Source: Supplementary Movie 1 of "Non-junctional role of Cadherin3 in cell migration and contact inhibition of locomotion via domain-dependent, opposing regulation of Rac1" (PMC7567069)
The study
The authors use mesendoderm from gastrula-stage Xenopus laevis embryos, as whole tissue and as single cells, to test how Cadherin3, including forms lacking part of the protein, affects cell migration and the response of migrating cells to contact with other cells.

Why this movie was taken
It is the wild-type description of the tissue-scale assay. A patch of animal cap ectoderm was removed at about stage 11.5, and the exposed margin of the mesendoderm mantle was placed on fibronectin-coated cover glass and filmed live. Cells express membrane-targeted GFP (shown in grey, brighter means more GFP). Different GFP levels mark cells from different regions around the marginal zone, so brighter and darker cells come from different sides. Single panel, inverted confocal microscope, 63x oil lens. Images are stated to be acquired every 15 s; the printed clock runs from 0 to 125 min, which suggests about 30 s per distinct movie frame. Scale bar 20 µm.

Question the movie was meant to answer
How do the leading-edge cells, their protrusions and the tissue margins behave over time, and in relation to cells from the opposing side?

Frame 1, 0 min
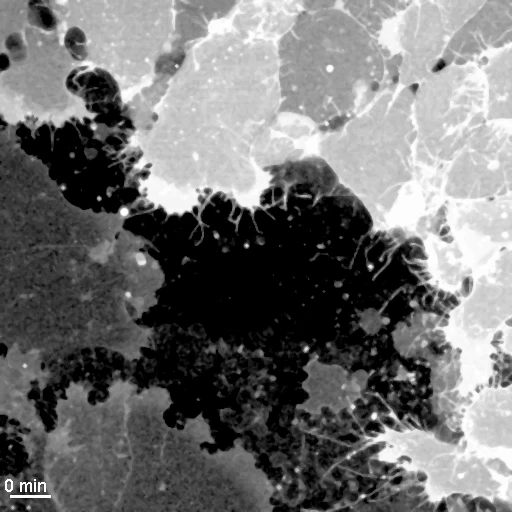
The mesendoderm mantle is the leading tissue of the gastrula: its cells crawl over fibronectin on the blastocoel roof, and margins from opposite sides of the embryo converge until the mantle closes. Other work shows that these cells grip fibronectin through integrins while Cadherin3 (C-cadherin) holds them to their neighbours; tension on those contacts helps direct protrusions outward, toward free substrate. Here glass replaces the roof, and differing membrane-GFP levels show which side each cell comes from, so the movie can test how a margin behaves when it meets its opponent.

At the start the mantle is still open. High-GFP cells form a cohesive sheet facing low-GFP cells across cell-poor substrate, although at one end of the gap the two populations are already close. The low-GFP cells lie flat with broad, smooth or scalloped fronts, which suggests lamellipodial spreading. The high-GFP margin instead bears many thin, sometimes branched processes; these could be exploring filopodia or retraction fibres left by a withdrawing edge, and one frame cannot separate them. Between the margins, isolated membrane patches and a faint mottled mesh touch the glass, probably cell undersides just making contact or membrane left behind. Whether either margin is advancing is not yet visible.

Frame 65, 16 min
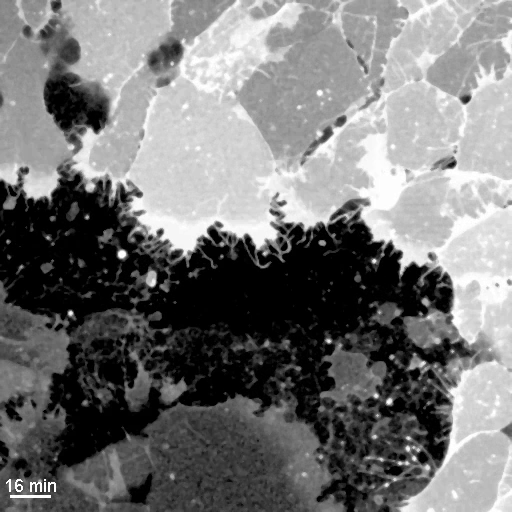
The opposing margins now separate where they had been closest. The large low-GFP cell facing the high-GFP processes first draws its flank back by at least 10 µm while its blunt tip holds or creeps forward. From about 12.5 min it collapses: its edge pulls back more than 30 µm in little over a minute, exposing substrate and debris it had covered and leaving fine threads. Such withdrawal fits contact inhibition of locomotion, in which touch suppresses the protrusion and strengthens contraction. However, from about 15 min a second low-GFP cell, still extending at 14 min, also recoils without visible contact with high-GFP cells, stranding membrane patches, so failing adhesion or pull from neighbours remains possible. Its neighbour meanwhile extends its broad front farther over the glass.

The high-GFP margin stays cohesive, closes a notch between cells and shifts into the gap, while short processes keep turning over. Debris beside it shifts similarly, so part of this may be drift or dragged matrix. Elsewhere along that margin, cells round up and withdraw within minutes, leaving their long processes on the glass: those, at least, were retraction fibres.

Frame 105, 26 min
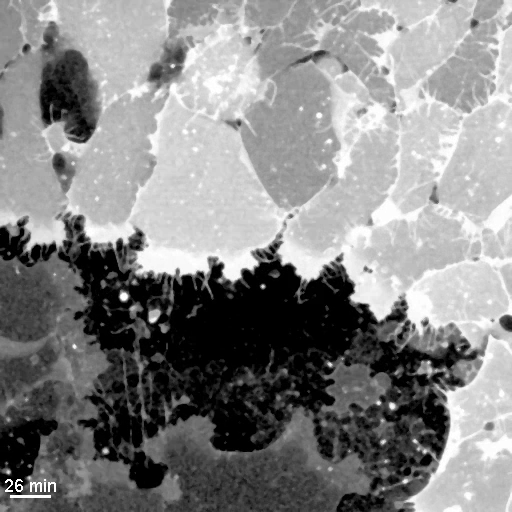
The high-GFP mantle advances as a sheet, and the low-GFP cells retake the ground they had given up, so the earlier retraction was temporary. High-GFP cells keep a nearly continuous, membrane-rich lamellipodial fringe. At the shoulder of the gap, neighbouring lamellipodia merge across a notch by about 21 min and then push forward over isolated membrane patches. Debris ahead of the margin moves in the same direction, far on one flank and little on the other. This is not simple stage drift; probably cell traction or a loose matrix also shifts, so real crawling is clearest at the shoulder.

A submarginal cell closes the cleft ahead while one opens behind it, suggesting that rear rows migrate too.

The recoiling low-GFP cell leaves long, parallel retraction fibres by 19 min; then, from about 21 min, neighbours spread in from both sides. On one flank, a low-GFP front now nearly meets the high-GFP processes, setting up a new test of contact inhibition.

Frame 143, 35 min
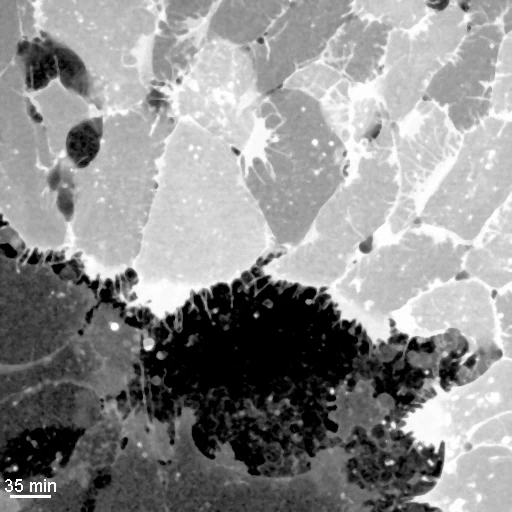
The high-GFP margin now redistributes its protrusions rather than advancing as a uniform front. The large leading cell concentrates a broad fringe into a narrower lamellipodium beside the low-GFP flank, while the margin facing open glass becomes a concave arc with thin, branched processes. There it loses ground relative to nearby debris, so many are probably retraction fibres. Debris and low-GFP cells on that flank shift with the high-GFP sheet, so the net displacement overstates crawling.

On the same flank, the low-GFP front widens until only a narrow, process-filled strip remains. The facing high-GFP fringe thins, as contact inhibition would predict, but fringe is also lost where no opposing cell is near. A low-GFP peak inside the gap likewise withdraws abruptly at 29–30 min, without visible opposing contact.

From about 30 min, a previously smooth high-GFP edge at the other end sends a lamellipodium over membrane-littered substrate. Behind the margin, a fingered protrusion spreads across a neighbour, probably beneath it, suggesting that following cells also crawl.

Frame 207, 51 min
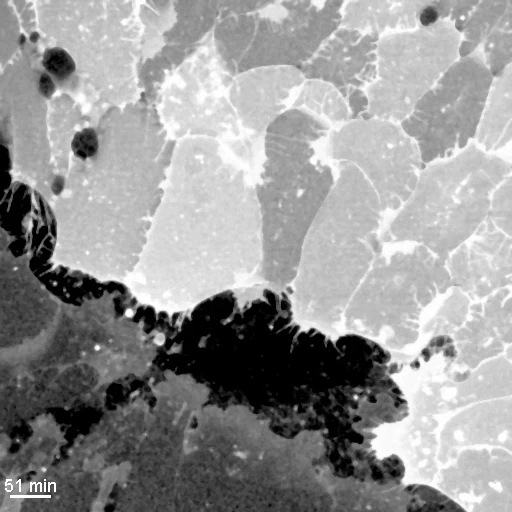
The mantle closes an internal cleft while its two margins still fail to join. The high-GFP lamellipodium that appeared at about 30 min crawls across membrane-littered substrate and meets the main high-GFP margin at about 48 min, leaving only a small pocket. By 51 min neither side visibly recoils. That fits cadherin contacts stabilising between cells of the same mantle, although three minutes is a short test and the label does not show cadherin.

On the low-GFP flank, the narrow strip reopens from about 43 min. By 51 min a high-GFP cell has pulled back on long retraction fibres, consistent with contact inhibition, though failing adhesion or pull from neighbours would look similar.

The concave arc also recovers: its apex advances 15–20 µm while nearby debris slides mostly along the front and no more than about 5 µm forward, so much of this is real crawling. A dimmer cell narrows and lengthens between the front cells, broadening its foothold at the margin, as in intercalation. Opposite, low-GFP lamellipodia cover much of the mottled mesh, shrinking the gap from both sides.

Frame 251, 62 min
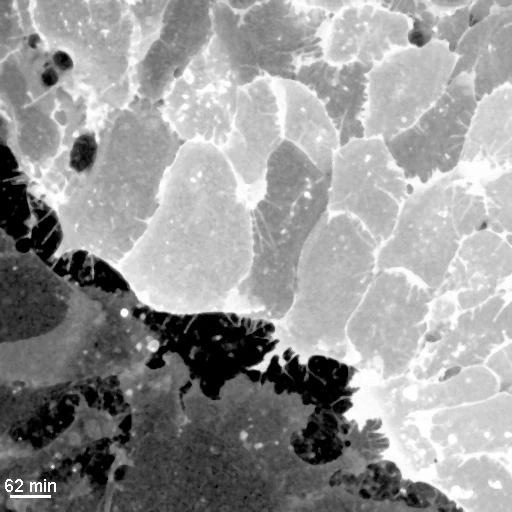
The two margins now begin to meet while both are still crawling. The former concave high-GFP arc advances and straightens although debris beside the flank contact hardly moves, and the dimmer cell broadens its foothold at the margin, continuing its apparent intercalation. Next to it, a high-GFP lamellipodium pushes out a pointed tip from about 55 min as low-GFP fronts spread toward it. By 62 min the tip reaches or nearly touches them, splitting the remaining gap, and low-GFP cells partly enclose a debris-filled pocket.

Contact does not yet produce a uniform response. On the near flank the large high-GFP cell closes the strip and abuts low-GFP cells without recoil, whereas farther along a high-GFP edge pulls back at about 58 min, leaving retraction fibres. Contact inhibition may therefore be local or transient. Toward the other end, the high-GFP margin overruns the isolated membrane patch that has lain on the glass since the start, leaving it comb-edged, and a low-GFP lamellipodium reaches its opposite side at about 60 min; this is left-behind or only locally attached membrane, so it says little about cross-mantle adhesion. The earlier join within the high-GFP mantle has held for about 14 min, its pocket shrinking to slits, which supports stable adhesion there.

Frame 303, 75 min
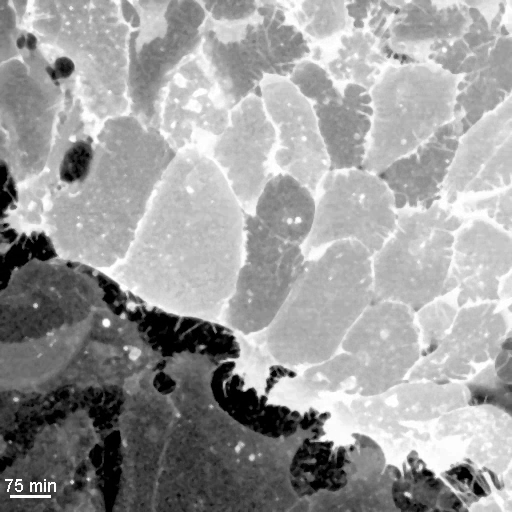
The margins hold contact at one point but recoil beside it. The high-GFP tip meets an advancing low-GFP front by about 66 min and stays joined as a bridge. From 66 to 69 min the adjoining low-GFP edge loses its lamellipodium and draws back into a smooth concave arc, clearing substrate. High-GFP fringe then fans into the vacated space, leaving a crescent by 75 min. That fits local contact inhibition with unequal responses, although tension on an edge pinned at both ends would also give an arc.

Two low-GFP neighbours meanwhile close their cleft into a thin continuous seam that holds, as the earlier high-GFP join did; same-side contacts seem more stable. The contact along the large high-GFP cell reopens as a narrow slit with retraction fibres, so it was transient. On the far flank, high-GFP cells recoil by 69 min on long fibres.

Behind this front, several rows, including the dimmer cell's rear, move forward, so the sheet is still advancing.

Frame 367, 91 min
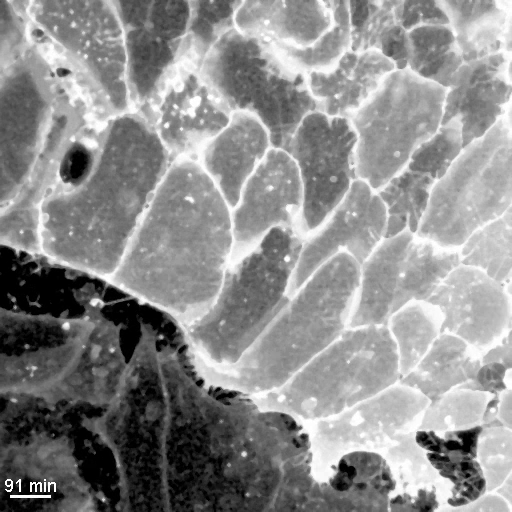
The two mantles close most of the remaining gap, but through repeated touching, release and renewed spreading. The bridge seen at 75 min breaks at about 78 min, merging the crescent with the neighbouring pocket and fraying the low-GFP edge, so that contact lasted only about 12 min. Soon after, another high-GFP lamellipodium meets the low-GFP flank. Both sides then spread back, reducing the crescent by 91 min to slits crossed by short, comb-like processes. Contact inhibition here probably delays joining rather than preventing it; whether the new contact matures is still open.

Farther along, a low-GFP lamellipodium nears the large cell's smooth edge, withdraws by 83 min, then re-extends into tapered peaks. Near-flank low-GFP cells draw back, and bright debris beside them moves more than 10 µm the same way, widening the gap, whereas their same-side seam persists.

High-GFP front cells lengthen toward the contact and their sheet advances about 6 µm. The facing low-GFP cell bodies also give way by a few micrometres, so the closure reflects real high-GFP advance rather than low-GFP cells moving in to meet it. The dimmer cell narrows and slants forward, and a follower's fringe overlaps its rear, suggesting that submarginal cells also crawl. The sharper cell borders may partly reflect a focus change.

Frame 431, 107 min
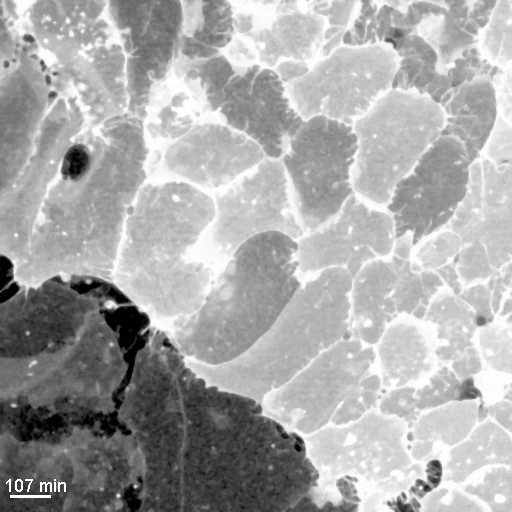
The mantles turn provisional touching into a largely continuous boundary, but not without another release. The crescent's remaining slits mostly seal by about 99 min. Farther along, at about 95 min, the low-GFP edge abruptly snaps back from a steady high-GFP margin, most of the opening appearing within 15 s and crossed by membrane threads; low-GFP lamellae cover it again by about 101 min. So sudden a recoil fits a contact failing under tension. It does not exclude contact inhibition, because in neural crest cells tension built across the contact is needed for them to separate (PMC5988567). By 107 min the scalloped interface is nearly continuous, with a few slits left; adhesion probably now outweighs recoil, although no marker reports cadherin.

The near flank shows the same delay. The taut high-GFP edge stays nearly straight until about 102 min, although its outer part touches a low-GFP cell a few minutes earlier. By 104 min it has buckled back in steps into an arc where two large cells meet, leaving thin threads. Low-GFP fronts then spread into much of that space by 107 min, reversing their earlier withdrawal.

Behind the margin, a follower pushes a membrane-rich protrusion between the large cell, whose flank indents, and the dimmer cell, which broadens. Following cells evidently remain motile as the front closes.

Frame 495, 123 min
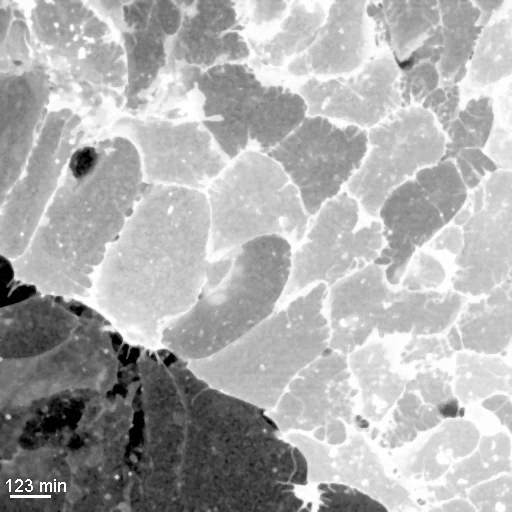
The opposing mantles now hold an almost continuous front, but the join still loosens and repairs itself. At about 109.5 min part of the boundary that seemed sealed at 107 min peels open, mostly within 15 s: the low-GFP edge springs back while the scalloped high-GFP margin stays in place, and parallel membrane threads span the opening. Low-GFP lamellae spread back along the threads and reclose it by about 115 min. The contact was evidently under tension and its cells stayed tethered; whether contact inhibition weakened it first cannot be seen.

On the near flank, low-GFP fronts and the large high-GFP cell shrink the arc to small slits. That cell concentrates a membrane-rich tip at the boundary, sending short threads toward or onto low-GFP cells, while the low-GFP cleft persists. On the far flank, a high-GFP edge sends out a membrane-rich, star-shaped protrusion from about 121 min, which grows over or among low-GFP membrane by 123 min and bears radiating spikes. Touching the other mantle does not suppress protrusion there.

The boundary itself barely advances, so crawling has largely given way to local remodelling. Behind it, the follower's bright protrusion recedes, the large cell's indented flank fills out, and a small lobe overlaps the dimmer cell.

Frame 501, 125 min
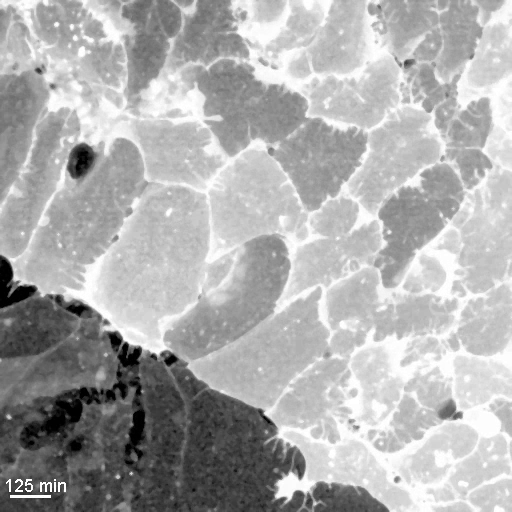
The low-GFP mantle now loosens internally while the boundary between the mantles holds. Just behind the near-flank contact, low-GFP cells part within about half a minute: a chain of small gaps, bridged by short membrane threads, links the debris-filled hole to the existing cleft by about 124 min, then changes little. Such a bridged opening fits a lamella peeling back under tension while staying tethered to its neighbour or the glass; contact inhibition between same-side cells is also possible. It qualifies my earlier suggestion that same-side contacts are more stable, since these can open too.

The large high-GFP cell keeps its membrane-rich tip against the boundary, its slits and threads nearly unchanged, so the fronts there are at a standoff rather than advancing.

On the far flank, the star-shaped high-GFP protrusion keeps its link to its sheet and spreads farther over low-GFP territory, while the adjoining high-GFP corner puts out radiating spikes. At least there, high-GFP cells remain protrusive against the opposing mantle.

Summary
Mesendoderm cells crawl on fibronectin while staying attached to their neighbours, so a mantle advances as a sheet and joins the opposing mantle through repeated contact tests. Low-GFP fronts recoiled by 16 min, then re-spread by 26 min. The high-GFP sheet advanced, but shifting debris means part of its movement was not crawling. At 35 min its margin was a concave arc with probable retraction fibres; by 62 min it had straightened and moved forward, and the gap had narrowed from both sides. A first bridge between the mantles formed by about 66 min and broke at about 78 min. As the boundary became continuous, low-GFP edges peeled off it abruptly at about 95 and 109.5 min, and each opening was covered again in 5–6 min. At 125 min the mantles met along a nearly continuous boundary that hardly advanced, with slits and threads remaining and one high-GFP protrusion still spreading over low-GFP cells. Behind it, followers kept remodelling. Adhesion probably came to outweigh recoil, but neither cadherin nor force was imaged.

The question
The movie answers this partly. It clearly shows that leading-edge cells alternate broad lamellipodia with thin processes, many left by retraction, and that the margins advance, recoil and re-advance (35 and 62 min). Opposing cells touch, withdraw and touch again before a longer-lasting boundary forms (66–78, 95–101 and 109–115 min). Recoil beside a contact at 66–69 min fits contact inhibition of locomotion. However, edges also withdrew without visible opposing contact (from about 15 min and at 29–30 min), so tension or failing adhesion could contribute. Responses also differed: some contacts recoiled, while at 121–125 min a high-GFP cell kept protruding across the boundary. Contact inhibition is therefore supported, not proven, and one wild-type explant cannot show Cadherin3's role.

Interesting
First, followers push fringes and lobes over or under neighbours (35, 107 and 123 min), while the dimmer cell reshapes between them. Followers may generate their own traction through hidden protrusions. I am fairly confident of the overlap, not of its force; z-stacks with mosaic actin labels and traction microscopy would test it.

Second, contacts release suddenly. Most of the 95 and 109.5 min openings appeared within 15 s, with the low-GFP edge springing back from a steady high-GFP margin, and low-GFP cells parted from each other in about half a minute near 124 min. This suggests tension stored across contacts. The speed is clear, the cause speculative; in neural crest, tension across the contact is itself needed for contact-inhibited cells to separate (PMC5988567). Laser cuts at the boundary or behind it, with a cadherin or tension reporter, would test it.

Third, retracting cells leave membrane threads and patches on the glass, which later fronts cross (16–51 min). These could be inert residue or adhesive tracks. Deposition is well supported for some threads, guidance is a guess; compare spreading over residue and over clean fibronectin.

